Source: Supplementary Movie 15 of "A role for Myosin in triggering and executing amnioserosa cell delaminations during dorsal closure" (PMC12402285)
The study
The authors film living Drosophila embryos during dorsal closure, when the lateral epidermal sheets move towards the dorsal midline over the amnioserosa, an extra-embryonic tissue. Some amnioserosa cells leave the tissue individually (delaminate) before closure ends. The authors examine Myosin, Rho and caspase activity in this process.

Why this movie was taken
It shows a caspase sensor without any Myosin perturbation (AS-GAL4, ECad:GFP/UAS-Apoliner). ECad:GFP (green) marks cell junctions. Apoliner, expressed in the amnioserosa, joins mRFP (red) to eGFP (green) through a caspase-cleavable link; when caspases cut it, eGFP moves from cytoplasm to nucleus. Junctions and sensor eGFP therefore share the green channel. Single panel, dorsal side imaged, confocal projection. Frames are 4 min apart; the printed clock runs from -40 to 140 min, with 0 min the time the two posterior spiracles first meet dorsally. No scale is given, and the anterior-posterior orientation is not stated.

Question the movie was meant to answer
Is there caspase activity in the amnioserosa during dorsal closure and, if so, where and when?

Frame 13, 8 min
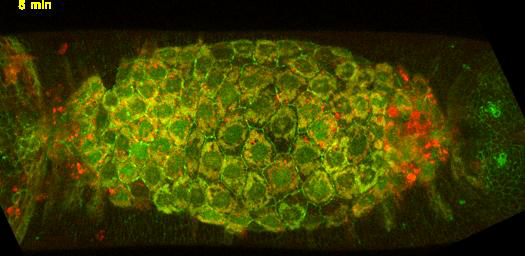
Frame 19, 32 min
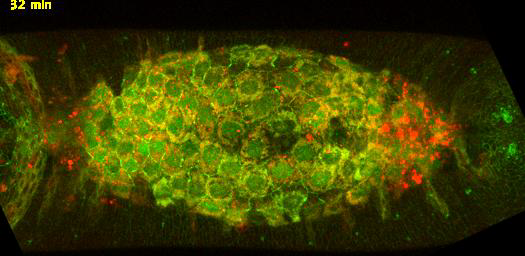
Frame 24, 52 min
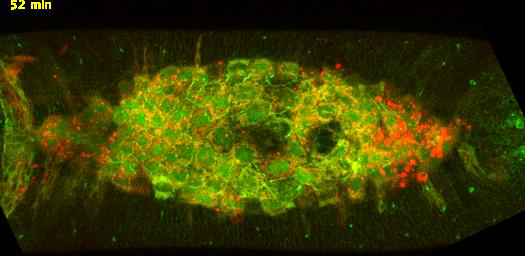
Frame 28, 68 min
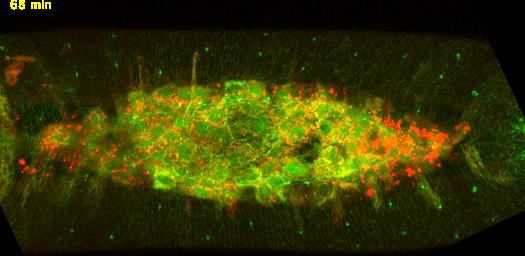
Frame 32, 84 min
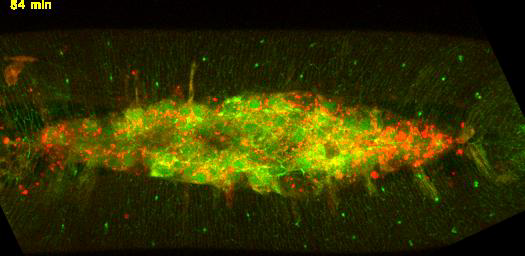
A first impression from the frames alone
Graded, anterior-first rise in nuclear eGFP in cells that stay in the sheet for tens of minutes. Seen: nuclei go from darker than their cytoplasm (-40 min) to similar or brighter, first in the anterior third (one cell from about -12 to -4 min, more by 24-32 min), then in central cells by 44-68 min. The bright cells keep their place and shape instead of leaving promptly. Known: Apoliner releases eGFP to nuclei after caspase cleavage, and amnioserosa cells die around the end of closure. Inference: the tissue may run a slow, sublethal or delayed caspase programme, with a spatial wave, instead of all-or-none death coupled to extrusion. Crowding is also greatest anteriorly and ECad:GFP shares the channel, so the gradient is not proven.

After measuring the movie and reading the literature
Early, anterior-first caspase signal in cells that stay
In a fly embryo tissue that is about to be discarded, a sensor for a death enzyme switches on earlier and more often at the front, and some of the marked cells stay in place for 20 minutes or more, as the authors themselves already report.

Apoliner is cut by caspases, sending its green half to the nucleus while the red half stays in the cytoplasm. The first reader saw nuclei turn green first at the anterior, in cells that stayed, and proposed slow or sublethal caspase activity. The observation holds as an anterior bias; the paper already reports both observation and reading.

Tests I could not make come first: no uncleavable sensor, no p35, no single planes, no sight of the Diap1 images, and no fate of the marked cells after frame 24. Cause and non-lethality therefore rest on the paper.

At the start nuclei are dark in both colours. I tracked 173 cells with a clear ring. Red also filled in over time, and raw nuclear green showed no anterior excess, so crowding and projection explain part of the change. With red as control, green entered the nucleus in excess: 34/58 anterior, 28/58 middle and 15/57 posterior cells gained clearly. The gradient was absent at frame 1 and survived correction for spacing. It is a bias, not a strict front: at frame 10 counts were 1, 3 and 1, and only from frame 12 did the anterior lead.

Staying green for about 20 min or more was found in 7/173 cells by a strict rule and 23/173 by a looser one, against 0/173 when red and green were swapped. The clearest cell held for about 52 min, beside a neighbour that turned on later. A cell touching the posterior void also turns green by eye.

In Movie 17, with reduced Myosin activity, the order repeats by eye but not convincingly by measurement. In Movie 18, with raised activity, green is early and broad. The GC3Ai sensor lights scattered cells only.

The best explanation is low caspase activity that builds up before most cells leave. The sensor accumulates, so persistence of signal is not persistence of activity. The paper says just this: activated first in anterior cells, blocked by Diap1, not inevitably leading to delamination, and GC3Ai only in cells that leave; Figure 6A is this movie. A travelling wave is not shown. What remains new is counts from one embryo. The finding is real, ordinary and already published.

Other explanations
1. Crowding, depth or projection. For: red N/C rises too and raw nuclear green has no anterior excess. Against: green-specific gain keeps its gradient after spacing is removed, mirror control 0/173, sharp single nuclei. Spacing is only a proxy for apical area; depth was not testable. About 0.07 as the full explanation; certainly part of the raw rise.
2. Caspase-independent nuclear entry of the sensor. Against: Diap1 block reported in the paper. Not tested here. About 0.03.
3. Slow ordinary death, with marked cells later delaminating. For: delaminations are mostly in the anterior half and posterior canthi, and the fate of the marked cells is hidden after frame 24. Against: the paper states most Apoliner-positive cells remain and GC3Ai marks only leaving cells. About 0.2 for the marked anterior cells, low for the tissue.
4. A signal passing between cells. For: two neighbouring cells turned on in sequence. Against: only an anterior bias is seen and middle cells are present from the start. Not demonstrated.

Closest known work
PMC12402285 (opened): same movie, same anterior-first order, same retention of cells, same low-level-caspase reading, plus Diap1 and GC3Ai tests. Left as new: only per-cell counts and durations in one embryo and a check against cell spacing. It cites refs 19, 37 and 38 for caspase activity throughout the late amnioserosa; these were not found in the searches and not opened. PMC11472926 (opened at passages): larval epidermal cells; GC3Ai in dying cells and a possible low-level caspase activity; different tissue. PMC8863954 and PMC10770159 (abstract openings only): non-lethal caspase activity elsewhere in Drosophila.

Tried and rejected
Raw green N/C as the readout: red N/C also rises. Automatic green-minus-red blob count: as many spots at frame 1 as later, and as many in the sign-flipped control. Anterior tracks after frame 24: red contrast lost. Movie 17 measure: 228 detections, many not nuclei, so weak. One mirror-control exception: cell 135 had a red excess from frame 1 for 17 frames under the looser ratio-only rule (1/173 against 33/173 green). Supplement images could not be opened. Eight searches gave nothing closer than the source.

